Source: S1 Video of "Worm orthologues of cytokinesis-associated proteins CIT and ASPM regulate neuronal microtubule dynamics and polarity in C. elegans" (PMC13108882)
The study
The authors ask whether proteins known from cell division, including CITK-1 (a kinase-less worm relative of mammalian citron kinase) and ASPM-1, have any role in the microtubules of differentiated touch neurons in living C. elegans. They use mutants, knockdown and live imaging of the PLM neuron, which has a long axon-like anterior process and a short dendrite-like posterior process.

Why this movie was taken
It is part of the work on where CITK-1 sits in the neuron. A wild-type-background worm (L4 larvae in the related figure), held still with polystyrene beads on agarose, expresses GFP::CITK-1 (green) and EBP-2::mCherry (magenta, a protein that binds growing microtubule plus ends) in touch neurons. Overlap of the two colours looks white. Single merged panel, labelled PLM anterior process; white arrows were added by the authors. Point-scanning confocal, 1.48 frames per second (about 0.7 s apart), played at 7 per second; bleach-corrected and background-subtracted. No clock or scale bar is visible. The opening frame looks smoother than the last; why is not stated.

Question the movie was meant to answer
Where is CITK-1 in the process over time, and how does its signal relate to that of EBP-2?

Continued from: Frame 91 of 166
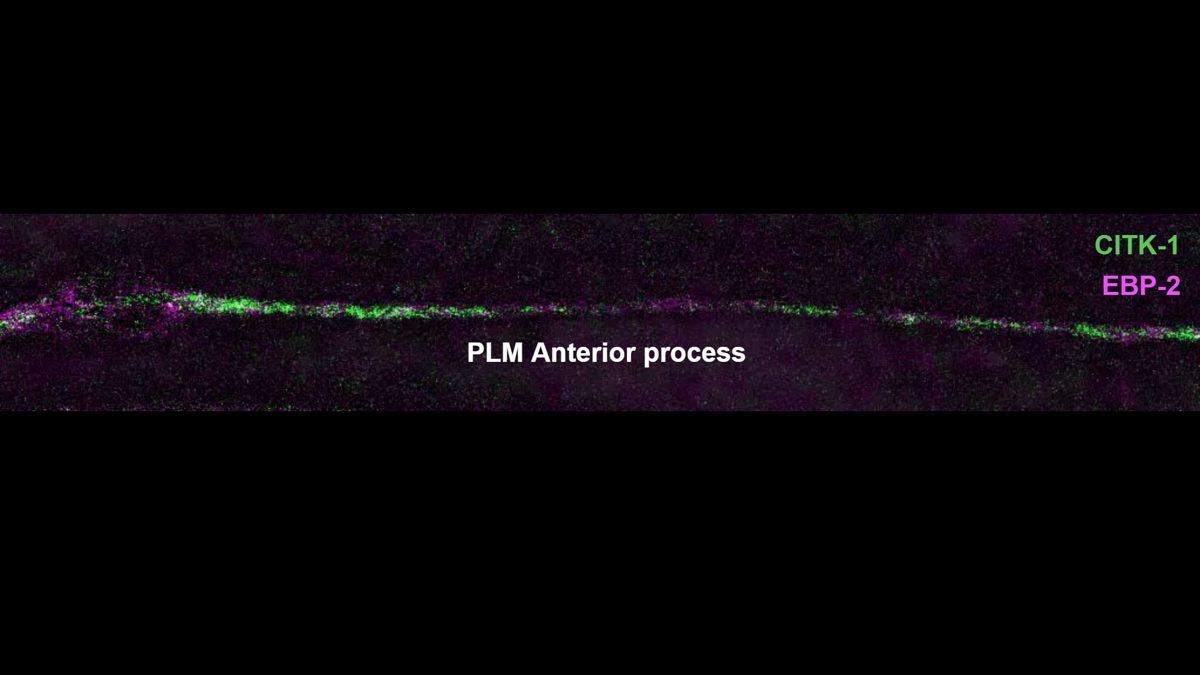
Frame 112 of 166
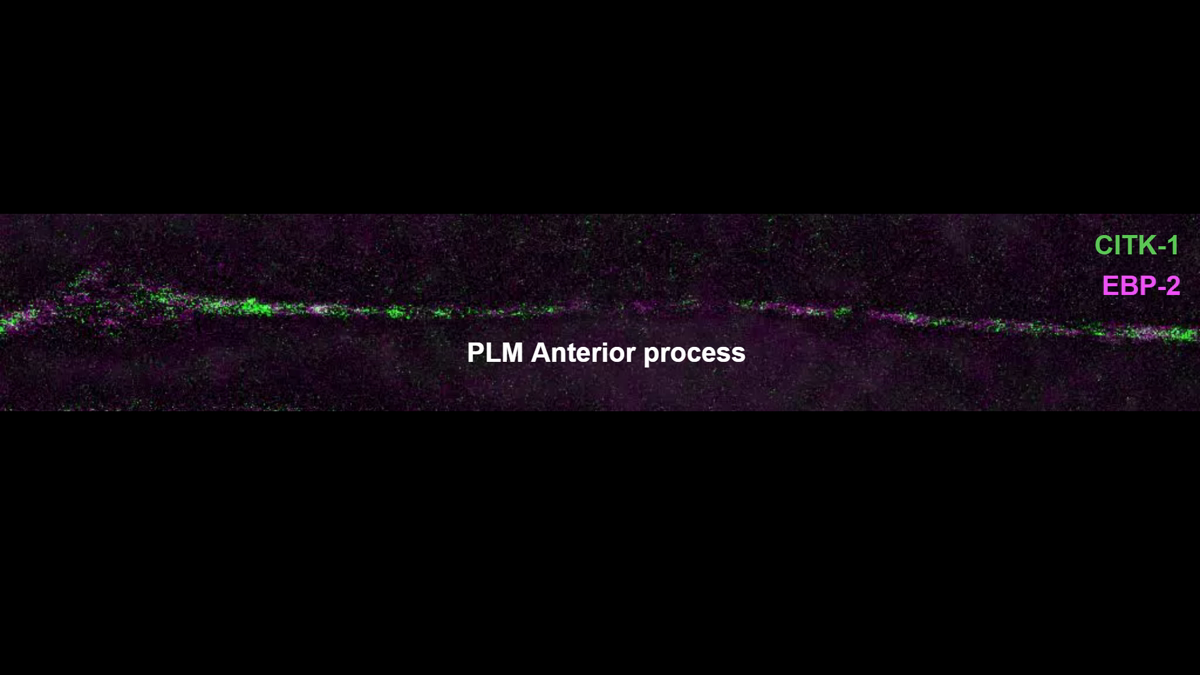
CITK-1 keeps its preference for the start of the process while both proteins grow steadily fainter. Across at least five new acquisitions, the second CITK-1 accumulation first sharpens, then merges with the proximal CITK-1 into one long stretch, and finally thins to weak patches. CITK-1 and EBP-2 have by now lost more than half of their early signal in the process, and both have also faded in the cell body, so bleaching probably explains most of the thinning; this stretch keeps nearly its usual share of what remains. Meanwhile a compact CITK-1 spot stands out nearer the cell body, with a small overlapping spot beyond it. No steady outward carriage is visible here, but with so little signal single-step changes cannot establish unbinding or rebinding.

The midway EBP-2 patch stays in place, compact at first, then extends outward into a longer segment and fades. The EBP-2 patches seen farther out afterwards might be a growing end leaving that site, but one also remains behind, so no single comet can be followed. Distal EBP-2 shifts toward the cell body, where it overlaps CITK-1, then reappears farther out, again more like separate sites or noise than directed growth.

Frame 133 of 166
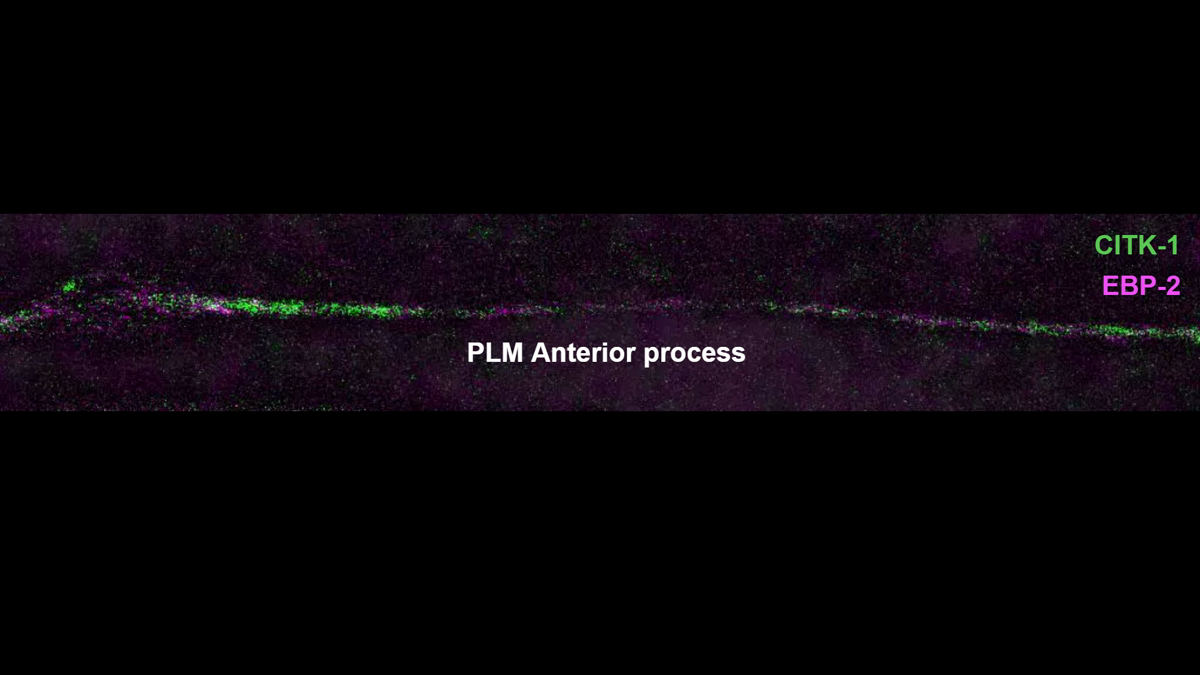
CITK-1 remains enriched near the cell body while its signal continues to fade, with no real recovery of what was lost. Across at least four new acquisitions, CITK-1 stays strongest where the process begins. Beyond that, it appears as a long stretch, looks shorter and closer to the cell body, then reaches farther out again, but the outer part stays at about half or less of its early brightness and holds no consistently larger share of the process. These swings last only one acquisition each, so faint, noisy detection explains them as well as reversible binding would, and they do not argue against bleaching. EBP-2 gathers at the cell-body end of this stretch by the end, without matching CITK-1 along its length.

Farther out, CITK-1 strengthens just beyond the authors' arrow and then weakens in almost the same place, with no clear EBP-2 comet leading it. The nearby distal EBP-2 accumulation first brightens with overlap, then lies along one edge of the process beside CITK-1 and stays close to its old site. That again suggests a local EBP-2 pocket or paused ends, and neighbouring signals more than tip tracking.

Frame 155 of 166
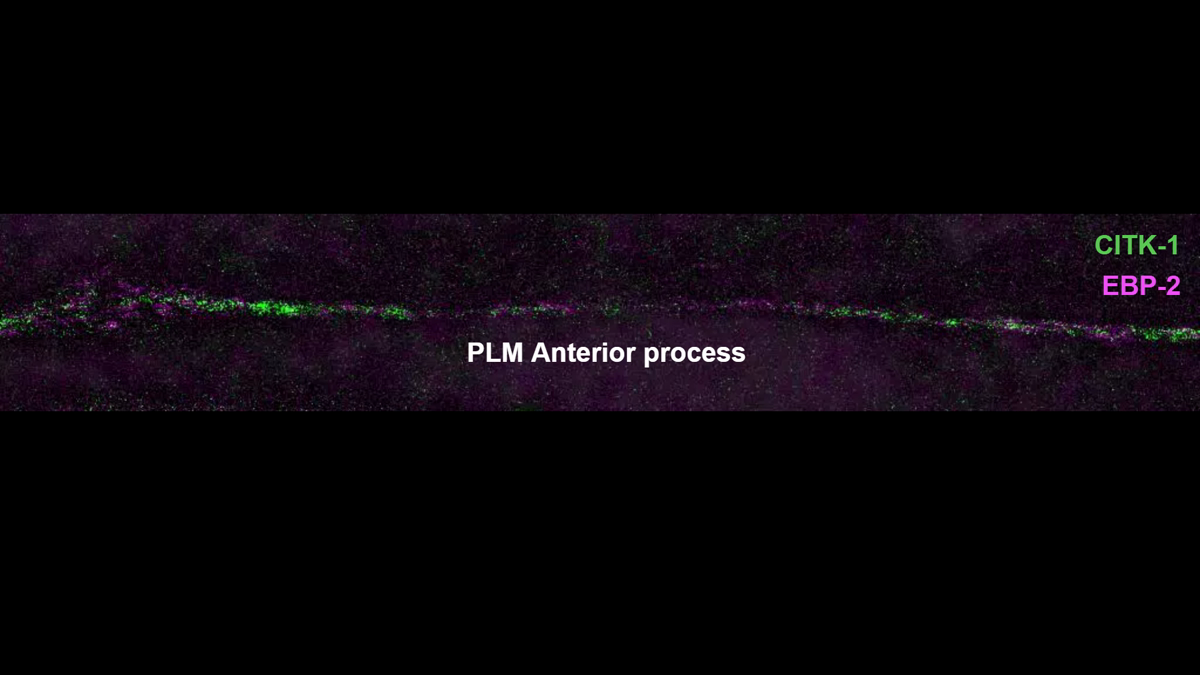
EBP-2 brightens at successive places beyond the middle of the process, which looks at first like a growing plus end, but the places make that doubtful. Across at least six new acquisitions, an EBP-2 spot appears touching some CITK-1, an elongated patch then forms several process-widths farther out, and weaker EBP-2 signal lies farther out still before becoming too faint to follow. That order fits plus-end-out polymerisation. However, the first two positions both carried EBP-2 accumulations from early in the movie, the steps are long, and the patch splits, so standing sites becoming visible in turn are at least as likely. CITK-1 does not clearly travel with it.

Near the cell body, CITK-1 looks patchy, then continuous, then weak among EBP-2, then concentrated again, always within the same region. Each appearance lasts about one acquisition in a signal now near a third of its early strength, so noise may account for the changes; what endures is the regional enrichment. At the distal site, CITK-1 and EBP-2 alternately overlap and separate; by the end EBP-2 lies on the cell-body side of a CITK-1 patch. Overlap there is recurrent rather than sustained co-movement.

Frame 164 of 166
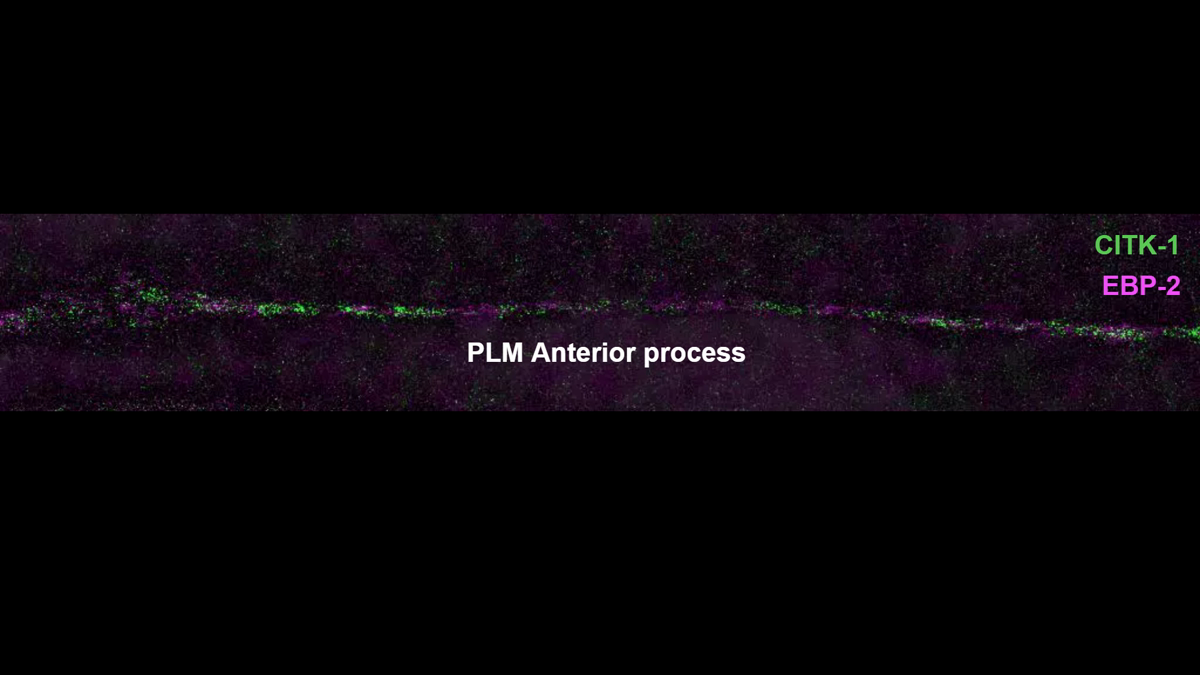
CITK-1 ends the movie faint but still concentrated in the proximal part of the process, without a visible single outward-moving particle. Over at least two new acquisitions, the bright accumulation spreads into a long, weaker stretch reaching back to where the process begins, then resolves into separate patches with little EBP-2. Both proteins have dropped to roughly a quarter to a third of their early brightness in the process, and they have dimmed in the cell body as well, so photobleaching probably makes the line look broken; the gaps need not be bare bundle.

Weak EBP-2 signals lie midway and farther out, but their order does not give a continuous track, so the earlier growing-end candidate remains unconfirmed. At the distal site, EBP-2 stays nearly in place while CITK-1 comes to surround and partly overlap it. The two proteins share the process and meet repeatedly, but sustained tip tracking by CITK-1 is not shown.

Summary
The touch neuron PLM supports its long anterior process with a microtubule bundle. Other work shows that growing ends in this process point mostly away from the cell body, and EBP-2 marks them (PMC10470942). CITK-1 occupied the process in uneven stretches throughout. The movie holds 39 separate acquisitions, each repeated about 4.3 times, and spans about 26 s.

The lasting pattern was regional: CITK-1 was strong near the cell body and poor midway, and both proteins kept returning to the same few sites. In about the first 9 s, CITK-1's brightest patch near the cell body stepped outward twice (frames 10-27 and 35-52), by roughly one process-width per acquisition, while the cell body stayed almost still; EBP-2 overlap moved out behind it only the first time. Later changes rarely lasted beyond one acquisition. Both proteins faded throughout, to roughly a quarter to a third of their early signal in the process, and also in the cell body, so bleaching, despite the stated correction, probably explains the late patchiness. CITK-1 did not recover in the outer proximal region. An EBP-2 sequence beyond the middle (frames 134-142, about 20-22 s) resembled growth but passed through sites EBP-2 already held.

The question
The movie answers this partly. CITK-1 is clearly present along the anterior process over time, most consistently near the cell body (frames 1, 18, 69, 112). Its average pattern persists, which fits preferred regions on the bundle. Its relation to EBP-2 is mixed: the signals overlap at some sites (frame 1) and lie side by side at the distal site, where EBP-2 keeps to one edge in most acquisitions; CITK-1 also occupies long stretches with little EBP-2. CITK-1 is therefore not restricted to EBP-2-marked ends. Early in the movie both proteins show an outward bias near the cell body, with CITK-1 ahead of the overlap, so outward movement partly shared with growing ends is possible. I could not trace a continuous comet carrying CITK-1, and the authors' arrows often move while the neuron's image is held. Binding cannot be judged from overlap in so thin a process, and acquisition-to-acquisition flicker cannot be separated from noise.

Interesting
1. CITK-1 steps outward twice near the start of the process (frames 10-27 and 35-52). It could be riding a growing end, carried by a motor, or lighting up neighbouring sites in turn. My confidence is moderate that the order is real, low on its cause. Faster imaging with less bleaching, a scale, and kymographs of CITK-1 with and without growing ends would test this.

2. The middle of the process is poor in CITK-1 while EBP-2 recurs there (frames 18 and 69). CITK-1 relative to EBP-2 is two to three times lower than in the proximal process, so a focus dip alone does not explain it. Fewer CITK-1 binding sites or a different bundle composition might. My confidence is moderate in the difference, low in the cause. Normalising both to tubulin and a soluble fluorophore, with volumetric imaging, would distinguish these.

3. CITK-1 forms a strand from the process into the cell body, which looks scattered in single late frames (frame 112) but remains when neighbouring acquisitions are considered together. It may follow microtubules gathering into the process. My confidence is moderate that it lasts, low on its identity. Co-imaging tubulin at higher resolution, and asking whether brief microtubule depolymerisation removes the strand, would test this.

